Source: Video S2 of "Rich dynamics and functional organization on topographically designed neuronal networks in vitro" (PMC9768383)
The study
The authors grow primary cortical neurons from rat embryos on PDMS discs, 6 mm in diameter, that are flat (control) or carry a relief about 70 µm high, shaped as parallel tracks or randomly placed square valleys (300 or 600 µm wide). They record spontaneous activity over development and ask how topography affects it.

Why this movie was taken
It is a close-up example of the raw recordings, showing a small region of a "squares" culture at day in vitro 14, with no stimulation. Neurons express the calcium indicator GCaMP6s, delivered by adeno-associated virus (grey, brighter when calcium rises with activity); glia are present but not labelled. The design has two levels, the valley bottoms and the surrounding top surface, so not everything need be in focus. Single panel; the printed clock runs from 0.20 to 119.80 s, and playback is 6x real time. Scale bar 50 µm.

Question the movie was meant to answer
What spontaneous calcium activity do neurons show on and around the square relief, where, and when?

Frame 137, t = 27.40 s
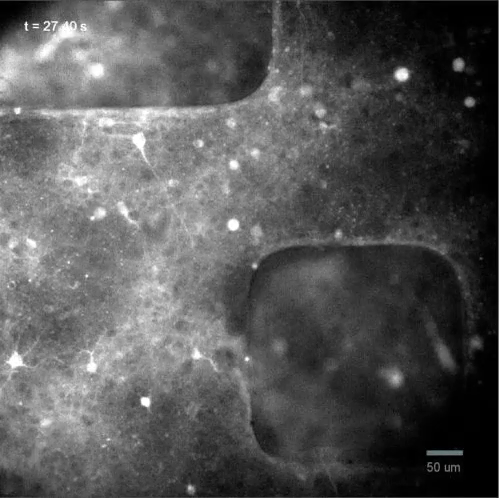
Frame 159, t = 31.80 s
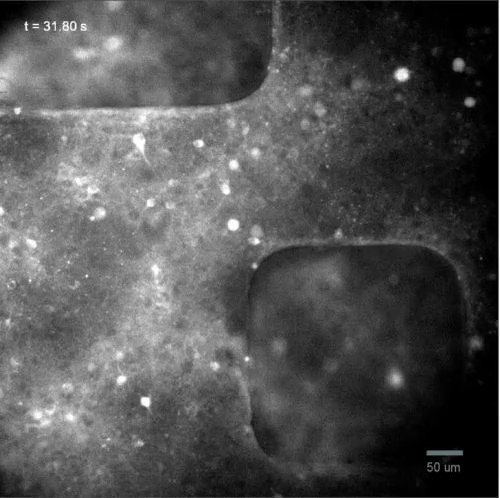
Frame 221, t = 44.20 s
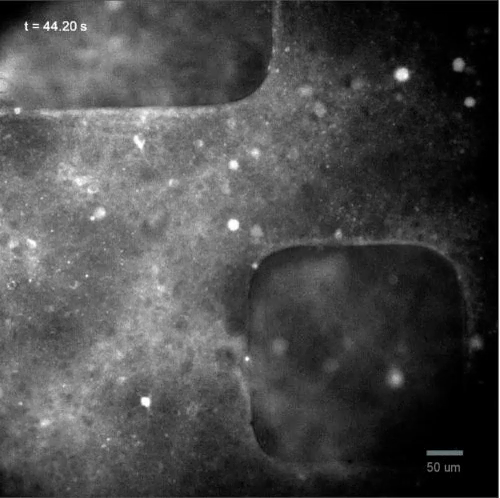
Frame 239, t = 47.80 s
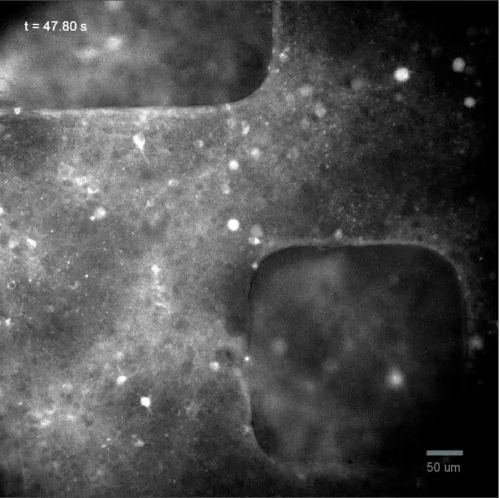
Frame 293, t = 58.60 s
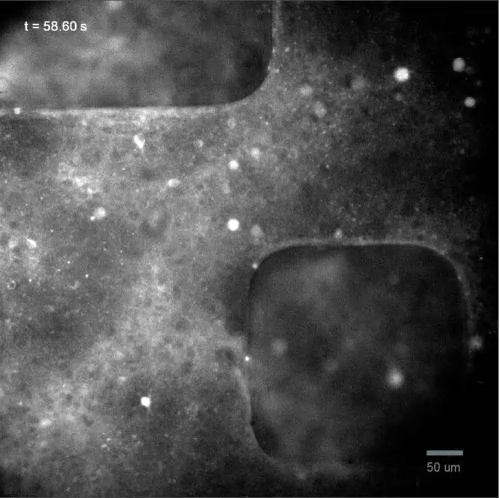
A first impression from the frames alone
The strongest third-set activation fails to ignite the large burst, while weaker ones succeed. At 69.4 s (frame 347) the third set looks stronger than at 27.4 s (frame 137) or 77.4 s (frame 387). The tapering neuron's process fills further, and the neuron beside it, a branching lower-plateau neuron and cells beyond the upper valley's corner fire with their neurites. Yet only the two weaker activations are followed by the large burst, within about 0.6 to 1 s. The neuron beside the tapering one also fires early in the small events near 3.2 and 93 s, neither of which spreads; at 27.4 s it is dim and it is bright only later in that large burst. One guess is that some of the extra cells are inhibitory and veto the spread. Another is that the 69 s event primed the one 8 s later, or that unseen drive from outside the field decides. This runs against a simple rule that more starters means more spread. There are only three third-set events before a possible large burst.

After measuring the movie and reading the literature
Brightest starter event fails to spread, once
In a small patch of cultured rat neurons, the brightest of three similar "starter" events was the only one not followed by a large burst; it happened once, and the movie does not show why.

First, what could not be shown. The cause of the failed spread cannot be tested here: there is one failure, no view outside the field, no marker of cell type and no stimulation. The one control I could run, for cells missing from the failed event, came out against that account.

The observation itself holds. One group of neurons, the "third set", fired fully or nearly so three times, at 26.8 s (A), 69.0 s (B) and 77.0 s (C). A and C were each followed 0.8 s after onset by a burst filling most of the field. B, the largest, was not: 1 of 3. At matched frames B's active area is about twice A's or C's at the second frame and three times at the third, yet its final extent is about 3.6 times smaller. Ten third-set points are active 10/10 in A, 10/10 in B and 8/10 in C, with summed signals 686, 821 and 355. Clipping is negligible at those frames.

Three results narrow its meaning. Weaker partial third-set events at about 3.4, 19 and 115 s also failed, so two of six ignite and failure is not rare. The large set fired at 44.4 s in a single frame with the third set silent, so the third set is not required; unseen drive or a very fast start exists. And the events are not one group at different strengths: B resembles A plus the group that fired alone at 93 s (R2 0.64, against 0.53 for A alone), while C resembles B only weakly (0.41).

I asked whether particular cells separate success from failure. An upper-valley soma lights up in A and C but not clearly in B, and "large core plus this soma" fits six of six events. But that rule was chosen afterwards, and the soma also fires twice without ignition. Of 113 candidate points, 2 are missing only from B, while 16 are missing only from C, which ignited. So this difference does not mark failure.

The inhibitory veto is equally unsupported: the neuron beside the tapering one fires weakly in A before ignition, and 33 points are unique to B. Priming and network state stay open. Over 17 events, early area still correlates with final size (Spearman 0.60-0.67); B is one exception.

The paper reports variable burst sizes and initiation sites at region level, with no failed-start analysis in the parts read. The nearest known work, a model of hub cliques, already makes identity and timing matter. What is left is one clear example.

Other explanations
1. Missing gate cells (about 10%). For: an out-of-focus upper-valley soma (95,67) reads 66 in A, 75 in C and 17 in B, where it looks like halo; 'large core plus this soma' fits 6 of 6 third-set events. Against: the rule was chosen after seeing the events, with two successes; the soma fires at about 3.5 and 19 s (41, 45) without ignition and not at 44.4 s; the edge point (106,121) also reads 28 at 93 s and 31 at 115 s, with 10 in a quiet window; (64,138) is weak in A (11); the control above. The point (324,185) is on only in A (25) and C (112), but keeps rising into the large burst, so may simply belong to it.
2. Inhibitory veto by B's extra cells (about 8%). For: the neuron beside the tapering one fires strongly at 3.2, 69 and 93 s, and 0 of 3 ignite. Of 113 points 33 are on in B only, so extra cells exist. Against: it fires weakly in A before ignition; no transmitter marker; with 33 candidates any could be blamed.
3. Priming of C by B (about 15%). For: order, residual calcium. Against: A ignited with only a different-set event 4 s before.
4. Recovery from an earlier large burst (about 10% as main cause). B came 24.6 s after the 44.4 s burst; C 33 s. Against: the 44.4 s burst came only 16.8 s after A's.
5. Third and large sets both driven from outside the field (overlaps the best explanation; about 40%). For: 44.4 s. The equal 0.8 s delay in 2 of 3 events makes independent coincidence unlikely.
6. Artefact: under 3%.

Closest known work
Nearest: PMC4177675 (opened, passages). Model with excitatory synapses only, in which a precise firing sequence in a clique of hub neurons ignites population bursts and stimulating or deleting single critical neurons can abolish them. Same: identity and order can matter more than amount of firing. Differs: simulation with imposed stimulation. What is left as new is one spontaneous example, at cell level, of a larger starter event failing between two that succeed; no mechanism.
PMC5567348 (opened, passages): 'major leaders' in cortical cultures; authors note no proof that leaders ignite bursts and that activity may start outside the monitored area. Same caveat; no failed-start analysis seen.
PMC6554329 (opened, passages): alternating burst initiation zones, threshold dependent on excitability and refractoriness.
PMC4815764 (opened, passages): bursts built from shared sub-population sequences, state dependent.
PMC4673430 (opened, passages): channels that predict network bursts.
PMC6235603, PMC3704913 (abstract openings only): driver cells; bursts arising from noise.
None of the ten searches returned a paper whose title or opening describes a larger starter event failing while smaller ones succeed.

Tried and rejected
My first reading, that cells missing from B mark failure, did not survive its control: 2 of 113 points on in A and C but not B, against 16 on in A and B but not C. A single deciding cell: the (95,67) soma fires without ignition at about 3.5 and 19 s and is silent at 44.4 s. Simple refractoriness: weakened by the 16.8 s interval before 44.4 s. C as a weaker copy of B: map correlation 0.41. Saturation and near-duplicate frames: not found. Other movies: too slow or no single cells. A first run of the control returned nothing and was repeated with a faster background filter.

